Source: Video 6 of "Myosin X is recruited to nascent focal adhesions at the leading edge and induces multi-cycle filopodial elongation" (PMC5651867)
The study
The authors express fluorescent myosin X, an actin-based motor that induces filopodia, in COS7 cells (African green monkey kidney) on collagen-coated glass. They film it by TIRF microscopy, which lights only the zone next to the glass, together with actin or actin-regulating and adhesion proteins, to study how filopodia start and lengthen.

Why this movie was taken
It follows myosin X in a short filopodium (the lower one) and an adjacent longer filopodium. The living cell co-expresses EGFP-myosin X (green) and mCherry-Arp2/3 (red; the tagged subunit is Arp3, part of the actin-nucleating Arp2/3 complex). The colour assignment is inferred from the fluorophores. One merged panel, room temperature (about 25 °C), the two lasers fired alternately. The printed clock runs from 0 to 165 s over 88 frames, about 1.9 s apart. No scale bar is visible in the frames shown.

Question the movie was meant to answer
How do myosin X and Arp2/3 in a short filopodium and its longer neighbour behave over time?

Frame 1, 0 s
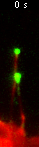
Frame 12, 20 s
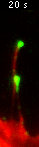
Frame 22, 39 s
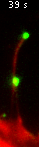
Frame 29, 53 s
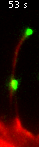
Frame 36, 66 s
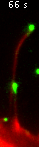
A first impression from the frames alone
The 'short tip' cluster may sit at the moving fork of two zippering bundles. Seen: from the first frame the cluster lies where two lower shafts meet and one shaft continues beyond. It slips cellward while the gap between the lower shafts narrows, stays intense throughout, and disperses soon after the gap disappears. Inference: a fork between zippering bundles also moves cellward, so the slip need not be retraction of a short tip. Motors could be held where they bridge two bundles and freed once the fork is gone. The background calls this structure a short filopodium, and barbed ends of a short bundle ending at the fork would look the same. Against a pure fork, the cluster is still well above the root when the gap closes.

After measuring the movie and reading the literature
Myosin cluster is a filopodium tip, not fork
In the one merger filmed, the bright motor cluster sits on the end of a separate short cell finger lying beside a longer one and does not track the closing point between them, so the authors' reading of it as a short tip fits better than a zipper fork.

This is one merger in one cell. Actin, membrane and barbed ends are not imaged, and no other supplied movie contains a merger (0 of 5).

The reader asked whether the nearer myosin X cluster marks the fork where two bundles zip together rather than the tip of a short filopodium. What was seen is there: two Arp3-labelled legs rise to the cluster, one shaft continues, the cluster slips cellward, and it disperses 6-10 s after the legs can no longer be separated.

The two readings predict different things. If both bundles continue beyond a fork, the outer shaft should carry the label of both legs. In 28 of 28 sampled frames it does not: it matches the left leg alone (0.97) and is 0.62 of the sum. The same code returns 1.01 on synthetic zippers and 0.60 on synthetic short tips. The cluster should also sit between the legs; in 28 of 28 it is nearer the right leg, and its green tail runs down that leg.

Motion is less clean. Early on (frames 2-16) fork and cluster both move cellward, as the reader saw. Later they part: the legs reopen below the cluster while it keeps sliding, and over all 28 frames the rows correlate at -0.28. When the legs nearly run parallel the fork row is poorly defined, so this test is weaker than the other two. The final closure, frames 57-62, occurs almost together along the shaft while the cluster moves about one pixel: sideways collapse, not a travelling fork.

The slip, about 14 nm/s, is slower than the 31 nm/s centripetal movement of myosin X patches in control filopodia, so an ordinary cause is enough. Why the motors leave when they do is untested. A short tip whose motors also bridge to the long bundle remains possible. In Video 1 two tips touch and part without visible transfer, one event.

After the motors leave, a step in red seems to retreat inside the merged shaft, faster than the cluster had slipped. It fits an uncapped core withdrawing, but one of three thresholds was unstable, and a receding base cone or a change in TIRF height could contribute. It is faintly visible in the authors' Arp2/3 kymograph and undiscussed.

The authors already call the cluster a short filopodium's tip and describe its release. The measurements support them for this event and weigh against a pure zipper fork. The finding is therefore mostly already explained.

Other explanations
1) Travelling zipper fork, both bundles continuing, motors held by bridging: predicts distal label = sum, cluster between the legs, same motion. The first two fail in 28 of 28 frames; motion agrees only in direction over frames 2-16. Likelihood 0.04.
2) Docked short tip whose motors also bridge to the long bundle: compatible with the best explanation and not excluded; release 6-10 s after gap closure fits it but does not show cause. Likelihood of some bridging 0.25.
3) Side branch (the long filopodium growing from the short one's tip, as in Video 5, a check, and Fig S4): disfavoured because the left leg is a separate process continuous with the distal shaft. Likelihood 0.05.
4) Crosstalk from saturated green making the junction: the long tip, also saturated, shows no clear red excess (64-96 against shaft 78-92), cluster 92-190; legs were measured at least 8 px away. Likelihood 0.03.

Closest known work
Nearest: PMC5651867 (source, opened): same event and same reading as a short tip. Left as new: only a quantitative check of tip against fork, and the undiscussed later retreat.
PMC7296148 (opened): actin bundles in fibroblasts fuse 'in a zipper-like manner' from their tips; lamellipodial bundles, no myosin X cluster followed.
PMC6689027 (opened): myosin X patches move centripetally with actin flow, 31 ± 5 nm/s in control filopodia; makes the slip ordinary; no merger in the passages read.
PMC11527427 (opened): excess motors at tips, which may rebind free actin and walk; no filopodial merger in the passages read.
PMC2910478 (opened): lateral filopodia merge in B16F1 cells; myosin II, not myosin X.
PMC5077179 (opened): bulges and bridges between filopodia; about 10% of filopodia show such defects; no release event in the passages read.

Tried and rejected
Free two-Gaussian fits above the cluster gave a weak false second component. Cluster offset from an extrapolated upper shaft was biased by bending and a neighbour; the legs were used instead. The first tracker drifted onto a neighbouring tip. The first amplitude test covered only frames 34-57; it was rerun from frame 2 with a synthetic positive control. Sigmoid edges before frame 68 lock onto the cluster; the threshold edge replaced them, its 1.8x setting unstable.

